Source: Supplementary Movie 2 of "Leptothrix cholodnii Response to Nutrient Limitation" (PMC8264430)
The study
The authors grow the filamentous, sheath-forming bacterium Leptothrix cholodnii SP-6 in microfluidic chambers, abruptly deplete single nutrients from the synthetic medium MSVP, and follow the cell chains over time.

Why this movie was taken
It is the sodium-depletion case (MSVP-Na), in which the sodium salts are replaced with potassium salts; the complete-medium control is a separate movie. It is a single panel of unlabelled cells in grey-scale transmitted light, with no fluorescent marker, so the sheath is not specifically stained. The square outline is the wall of a growth chamber of 100 µm × 100 µm, about 1.3 µm high, which keeps cells in one plane; narrow channels open at left and right. Cells come from a 2-day liquid culture in complete MSVP and are kept at 25°C. The printed clock runs from 00:00 to 09:55, read as hours:minutes, which with 120 frames gives about 5 min per frame. A scale bar is drawn, but its length is not stated.

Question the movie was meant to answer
How do the attached cells and cell chains behave over time in medium lacking sodium?

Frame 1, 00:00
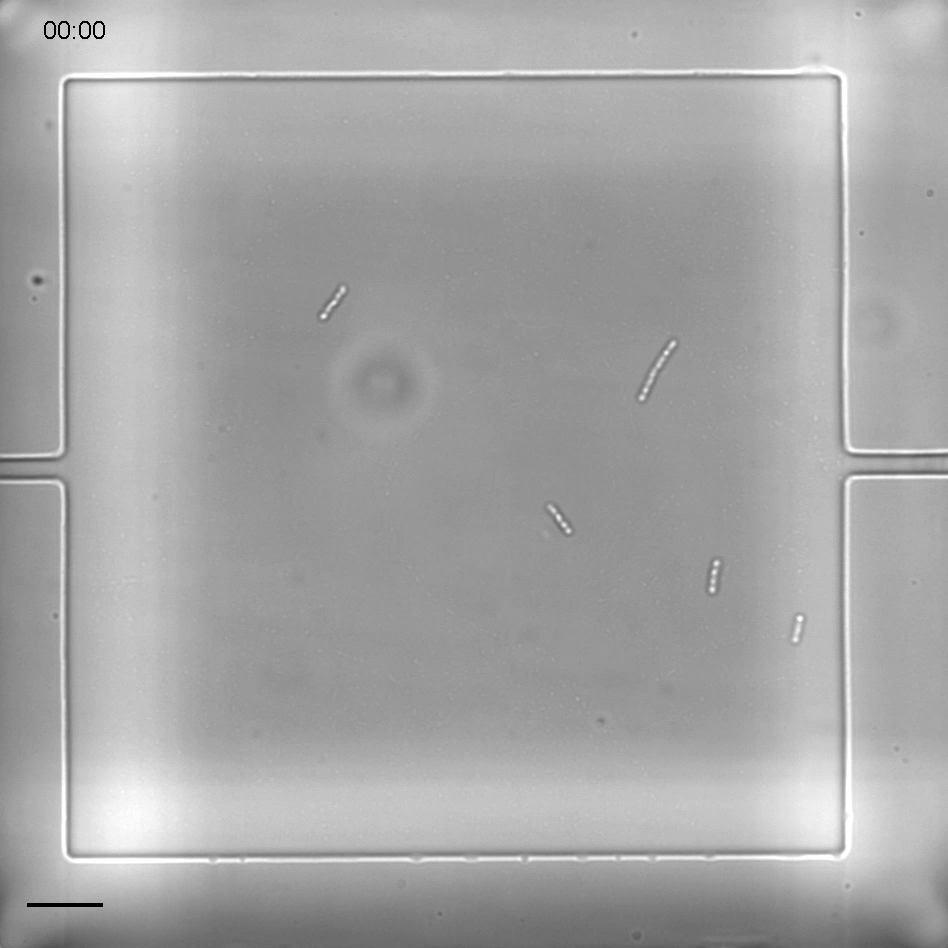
Leptothrix cholodnii is a freshwater bacterium whose rod-shaped cells divide along one axis and stay joined end to end. In earlier work, its cells were shown to secrete glycoconjugate nanofibrils that weave into a sheath around the chain; the fibrils also help cells hold to surfaces. A filament lengthens because cells all along it grow and divide, so a well-fed chain should elongate at an accelerating rate. The shallow chamber keeps that growth in one plane. Replacing sodium salts with potassium salts asks whether the cells need Na⁺, for instance for sodium-coupled uptake or ion and pH balance, to grow, stay attached and remain chained. Many freshwater bacteria need little of it, so normal growth is a real possible outcome.

At the start, five short, well-separated rods or chains occupy the chamber. Judged against its 100 µm width, four are about 3.5–5 µm long and the fifth, slightly curved, nearly 9 µm, so each is probably one to a few cells. The bright beads inside them lie about a micrometre apart, too close for each to be a cell; they are probably storage granules such as polyhydroxybutyrate, carried over from the two-day culture. No sheath can be discerned without a stain, and one frame cannot show attachment or growth.

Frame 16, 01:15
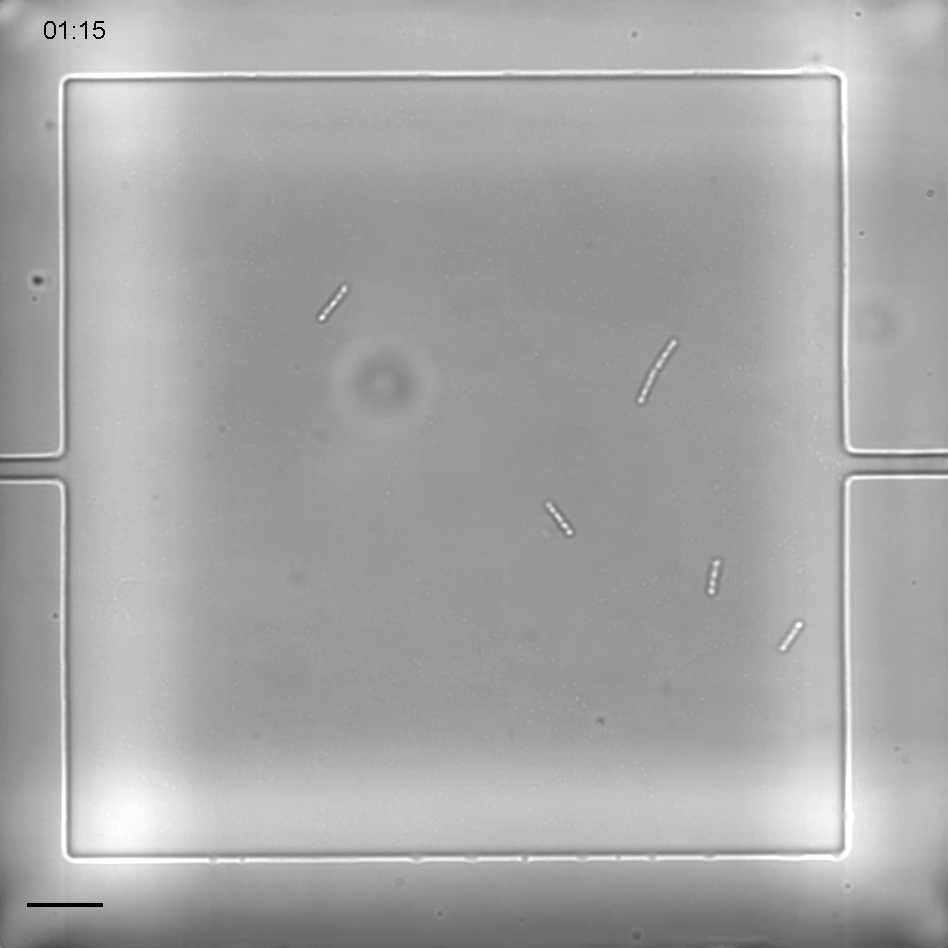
The cells are already growing slowly without external sodium, and most are holding on to the surface. Over 75 minutes the four stationary rods and chains lengthen by only about 0.2–0.5 µm each, roughly 4–12%, extending along their own axes with little displacement. This small gain could be recovery from the two-day culture, carried-over sodium and reserves, or a low sodium requirement; it cannot yet separate these. The curved chain now has a clearer break between its bright beads near the middle, possibly a forming or maturing division site, but its halves remain in line.

The shortest rod, nearest the side wall, behaves differently: it pivots by about 20° and slides roughly a micrometre away from the channel, mostly in the first half hour, then stays put. The largest step comes between 00:20 and 00:25, when both its ends move, so it was probably held only loosely and was nudged by flow before firmer contact formed. It also gains most, about 0.7 µm or a fifth of its length. The chamber is too shallow for tilt to explain that, so this rod already leads.

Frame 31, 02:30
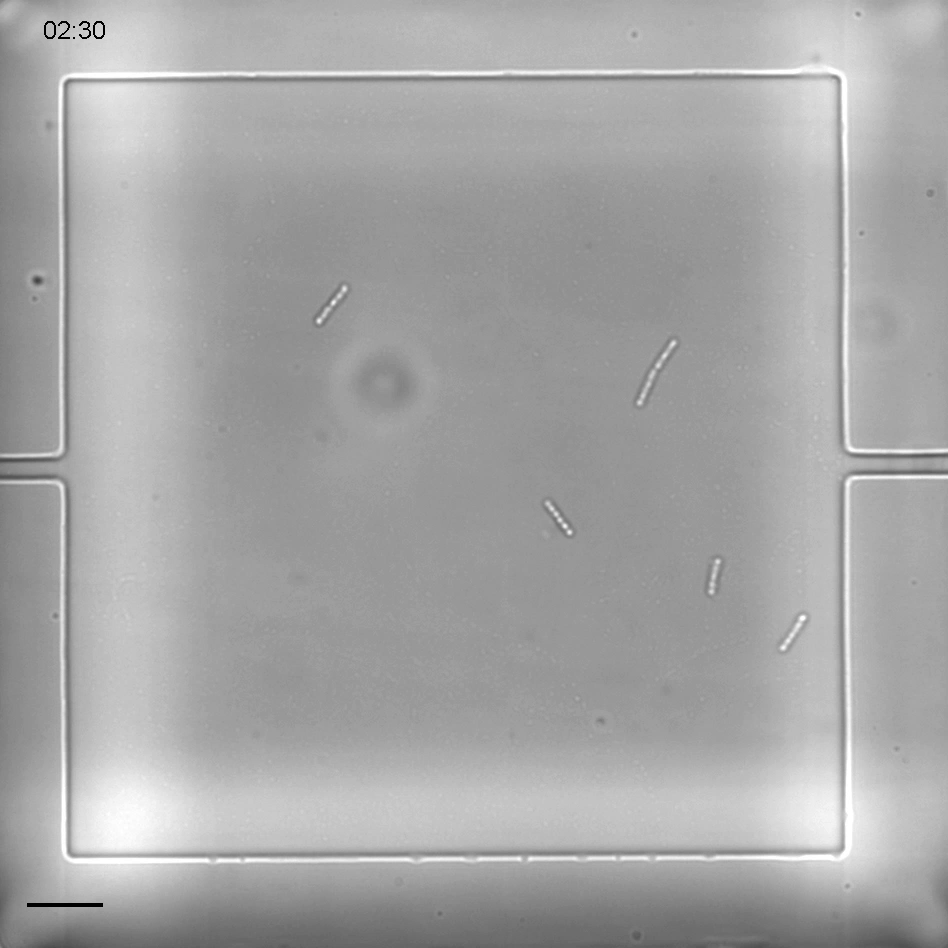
The cells keep elongating without external sodium, but at very unequal rates, and all five hold their places. The rod nearest the side wall gains most, roughly 1 µm or about a quarter of its length, with its end nearer the channel advancing while the other stays fixed. The rod at the opposite end of the group gains about 0.6 µm (11%). The short rod, the central rod and the curved chain add only some 4–6%, little more than measurement error, and the central rod has slowed since the first 75 minutes.

All share the same medium, so sodium lack alone does not explain this spread; the cells probably differ in reserves or in recovery from the two-day culture. Growth from a fixed end fits anchoring near that end, probably by surface nanofibrils, with new wall pushing the rest outward. In the wall-side rod the fixed end is the one that swung furthest during its earlier pivot, so its hold formed after it came to rest. No separation is visible, and division cannot be resolved.

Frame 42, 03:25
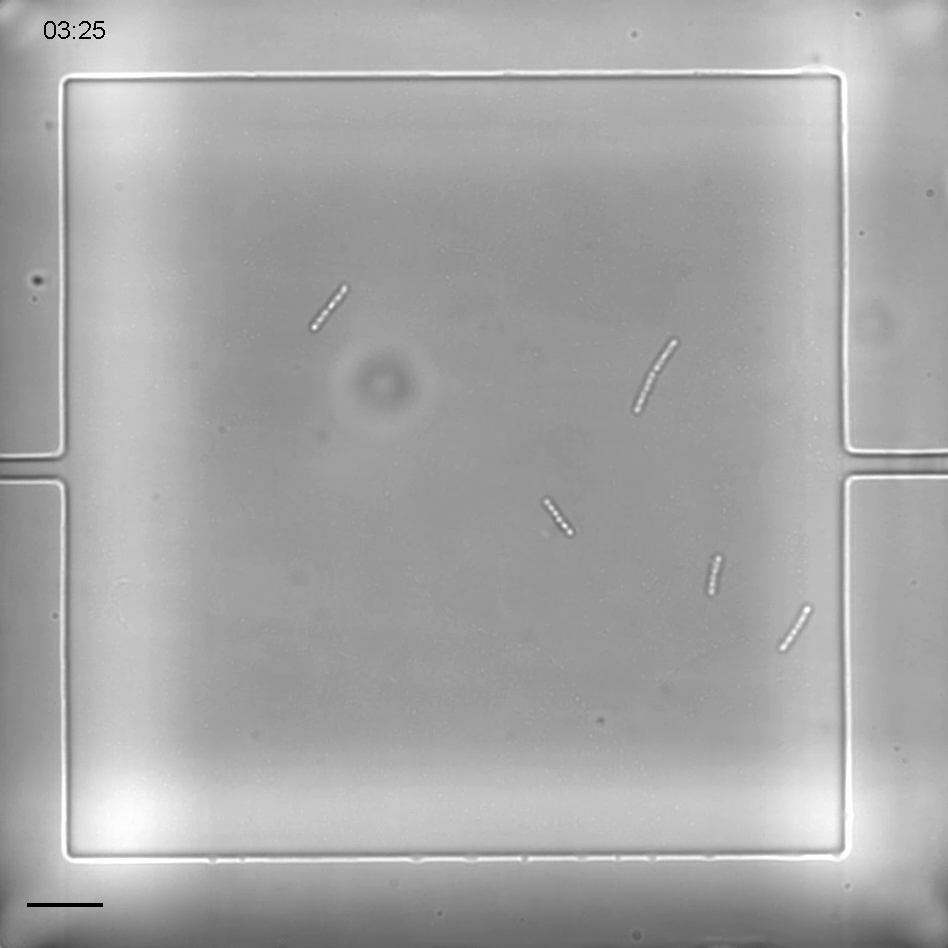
The cells are leaving their lag without external sodium: elongation speeds up rather than fading. In 55 minutes the wall-side rod gains about 1.3 µm (roughly 27%), the rod at the far end of the group about 1 µm (18%), and the curved chain, nearly stalled before, about 1 µm (11%). The short rod adds about 9% and the central one perhaps 5%, close to error. Relative growth rates rise in at least the three fastest, with the wall-side rod now on course to double in under three hours. This favours staggered recovery from the two-day culture over a progressive sodium shortage, although carried-over sodium could still contribute.

In the faster growers one end stays put while the other advances steadily. Their advancing ends point in opposite directions, so a common flow is not pulling them out; growth pushing away from an anchored part is likelier, probably held by surface nanofibrils. The curved chain stays joined across its mid-chain break, and no cells separate or detach.

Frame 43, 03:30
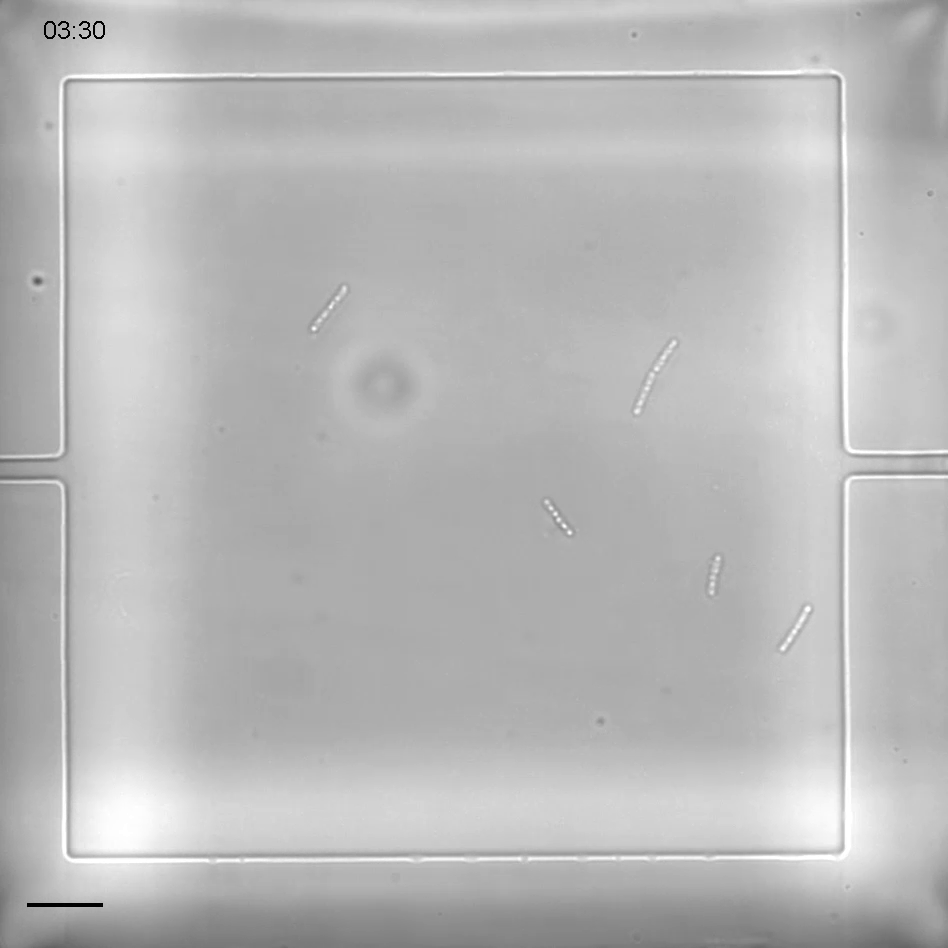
The cells show no resolvable change in these five minutes: all five rods and chains keep their places and orientations, and none divides visibly, breaks or detaches. That is what their recent growth predicts. Even the wall-side rod, the fastest, should add only about 0.1 µm in this time, roughly one pixel. The free ends of the curved chain and of the rod at the far end of the group may have crept outward by about that much, in the directions they were already growing, but this is within measurement error. The interval therefore fits continued slow elongation without showing it, and gives no sign of sudden shrinkage or lysis from lack of sodium.

The beads in the curved chain stand out more clearly, but lighting and probably focus changed across the whole field, so this is not evidence of new granules or septa. Its two halves remain joined and in line.

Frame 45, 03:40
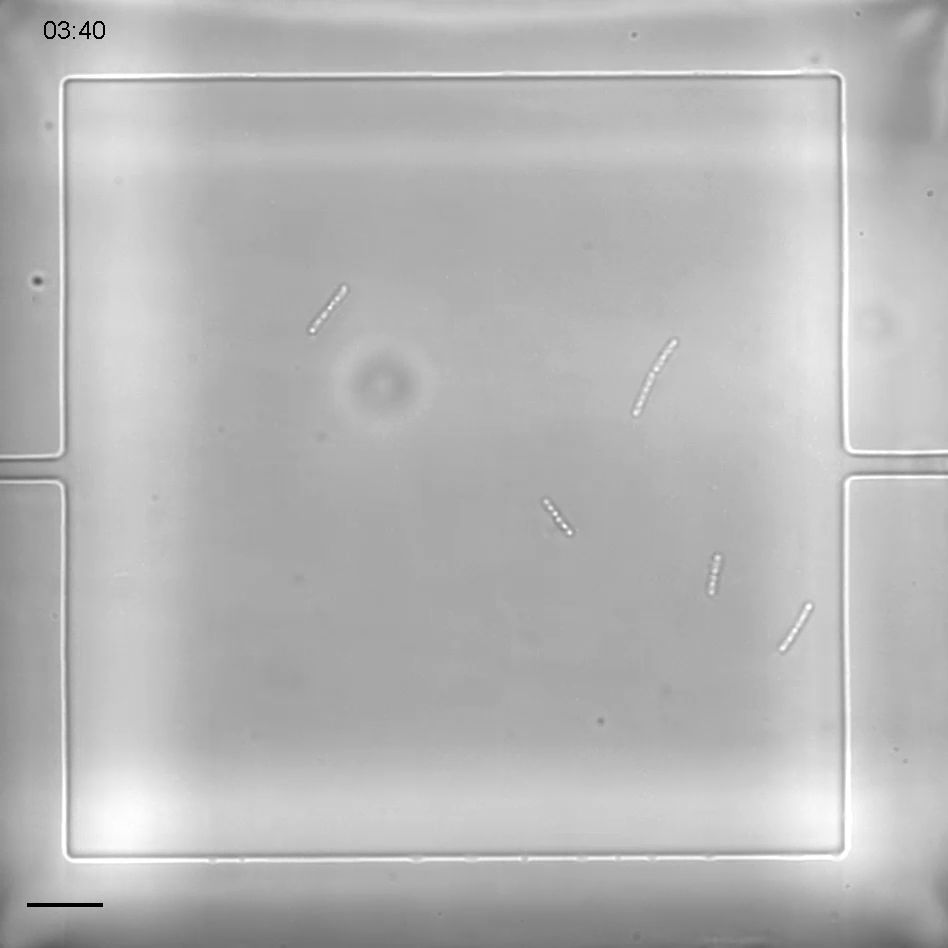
The three faster growers are still elongating without external sodium, and the growth is now just measurable over ten minutes. The wall-side rod, the rod at the far end of the group and the curved chain each gain roughly 0.2–0.3 µm, about what their rates over the previous hour predict. This is only two or three pixels, so it supports continued growth but cannot show further acceleration. The wall-side rod again advances toward the wall from a fixed end, the far rod extends the opposite way, and the curved chain lengthens mainly at its end nearer the chamber centre. That repeated direction fits wall synthesis within the cells pushing the less firmly held end outward, rather than drift.

The central and short rods change by no more than about a pixel, as expected for slower cells. The curved chain's halves stay joined across the mid-chain break, and no cell detaches or lyses.

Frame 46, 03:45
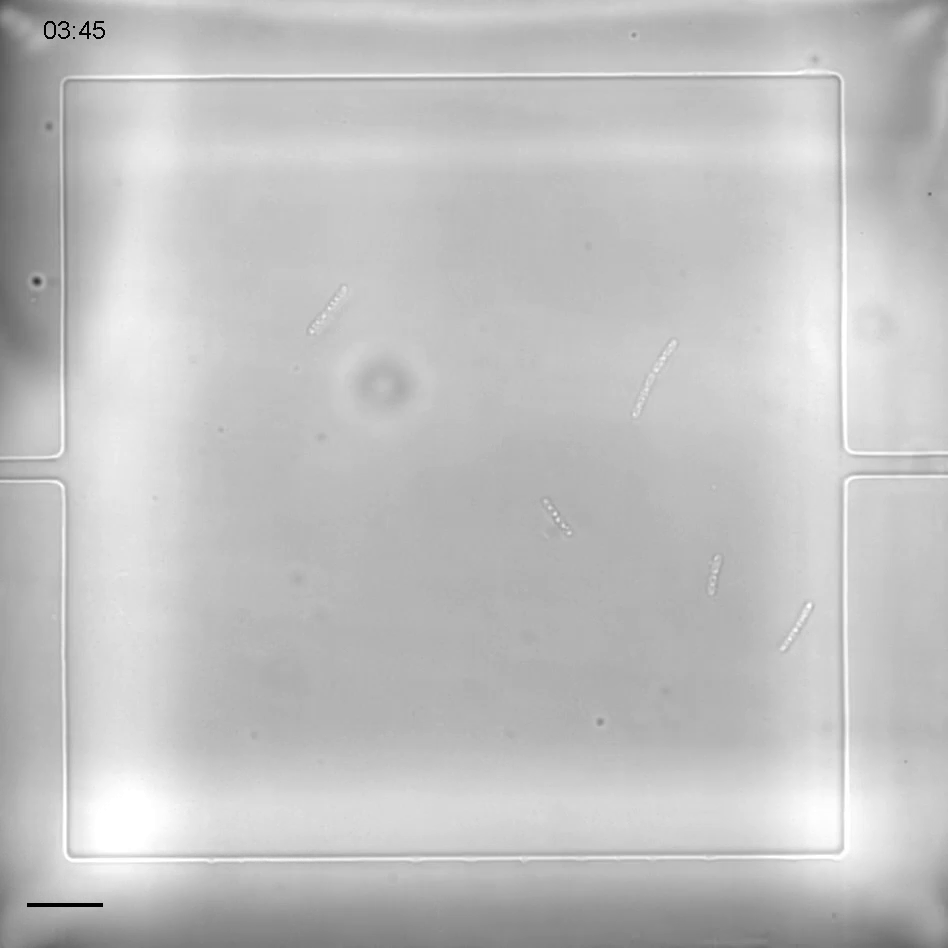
The cells show no resolvable change over these five minutes: all five rods and chains keep their positions and orientations, and none detaches or separates. The ends of the curved chain and the wall-side rod lie at most a few tenths of a micrometre further out, which is compatible with the growth already measured but too small to count on its own.

The cells look fainter and their bright beads smaller and less regular, which could suggest that they are using up storage granules or losing contents. However, focus shifted across the whole field, altering the chamber wall's edge as well, and all the cells changed together within one frame. Lysis would more likely strike cells one by one and leave ghosts or shortened chains, and none is seen. Grainy spots beside the far and central rods could be secreted material, but unstained and at this focus they cannot be identified as sheath.

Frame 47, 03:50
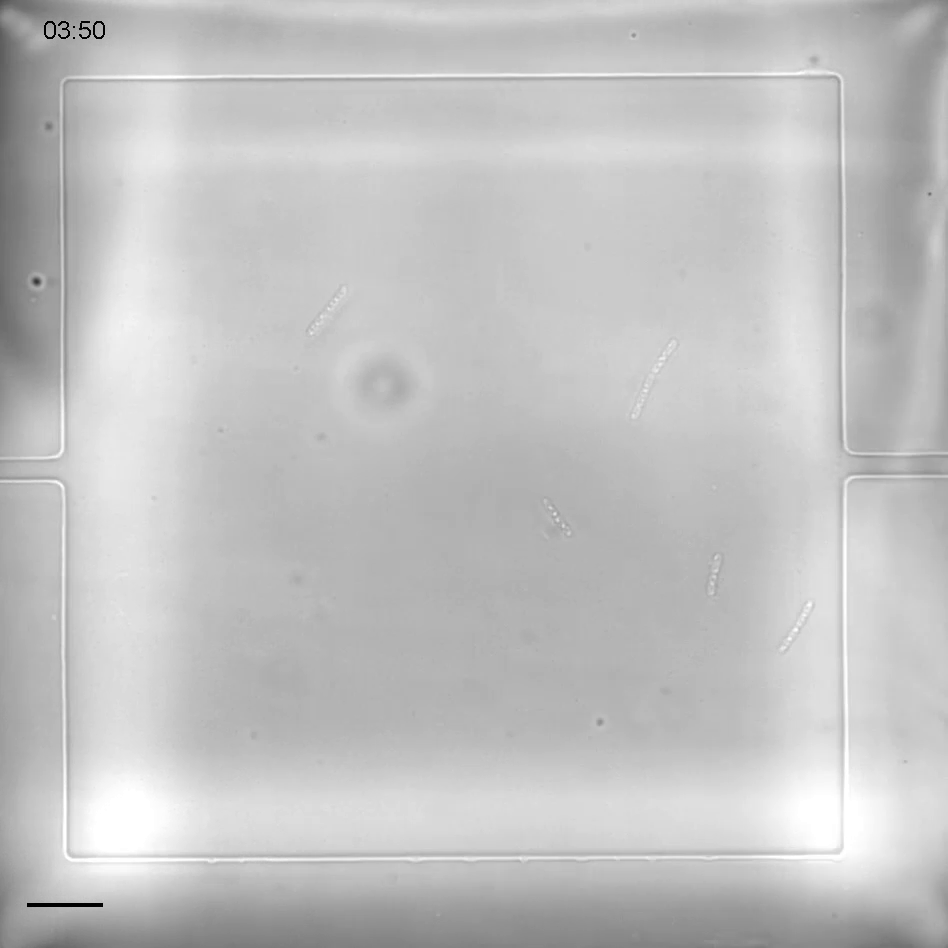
The cells show no resolvable change over these five minutes, which is what slow, anchored growth predicts. The curved chain's end nearer the chamber centre lies about a pixel further out, roughly 0.1-0.2 µm, while its other end stays put. The free ends of the wall-side rod and the far rod may have crept by a similar amount. These shifts match the directions and rates measured over the last hour but are within error, so they add only weak support for continued elongation without external sodium.

The bead rows persist in all five rods and chains, with no ghosts or shortening, which argues against the fading at 03:45 being the start of lysis. The curved chain's halves remain joined and in line across the mid-chain break, so any division there has not led to separation. The faint material beside the central rod is still there, so it is probably real, but whether it is secreted sheath or debris cannot be told unstained.

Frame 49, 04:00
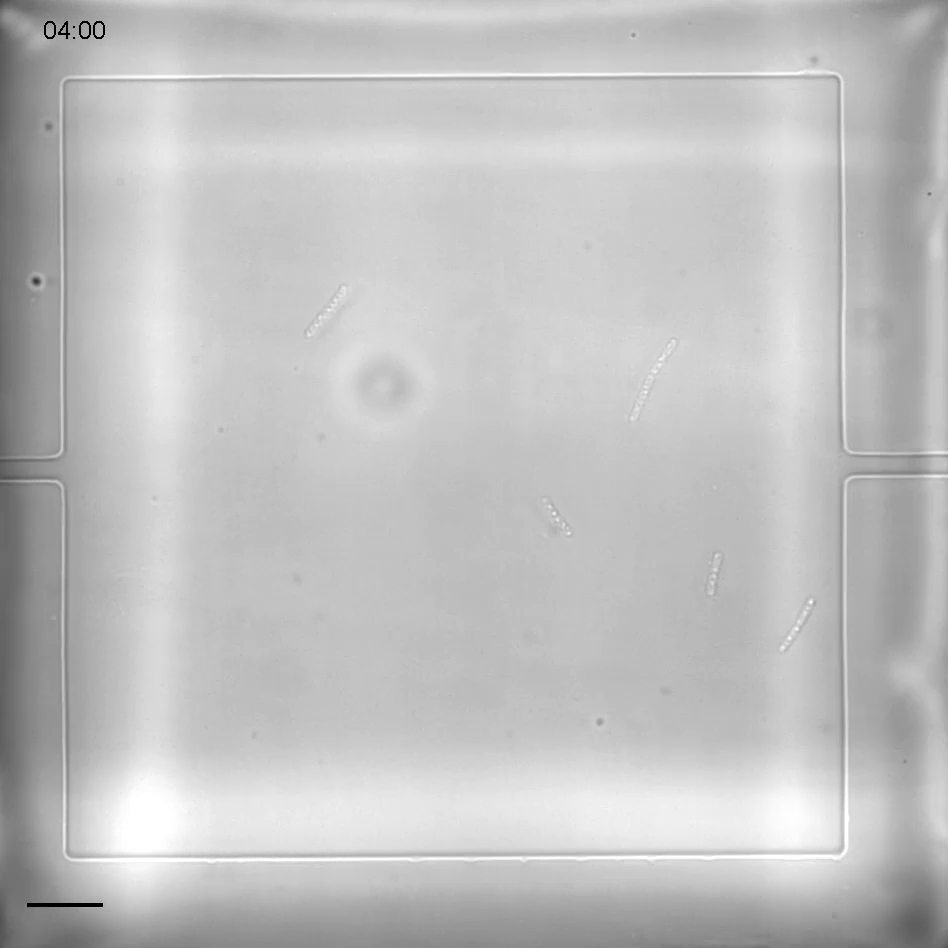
The cells continue to elongate without external sodium, and ten minutes is again just enough to see it. The rod at the far end of the group, the wall-side rod and the curved chain each gain roughly 0.3–0.5 µm, a few pixels. The first two again extend from their established free ends while their opposite ends hold, as expected if wall synthesis pushes away from an anchored part. These gains match or slightly exceed the previous hour's rates, so they give no hint of a sodium shortage, but they are too small to prove acceleration.

The central rod, so far among the slowest, reaches at most 0.1–0.2 µm further, within error. Its beads have nevertheless crept apart since 03:25, so it is still growing, only slowly. The short rod barely changes.

Bead rows are distinct again in most cells, so the fading at 03:45 was probably focus rather than consumed granules. The curved chain remains joined, and none of the cells detaches or lyses.

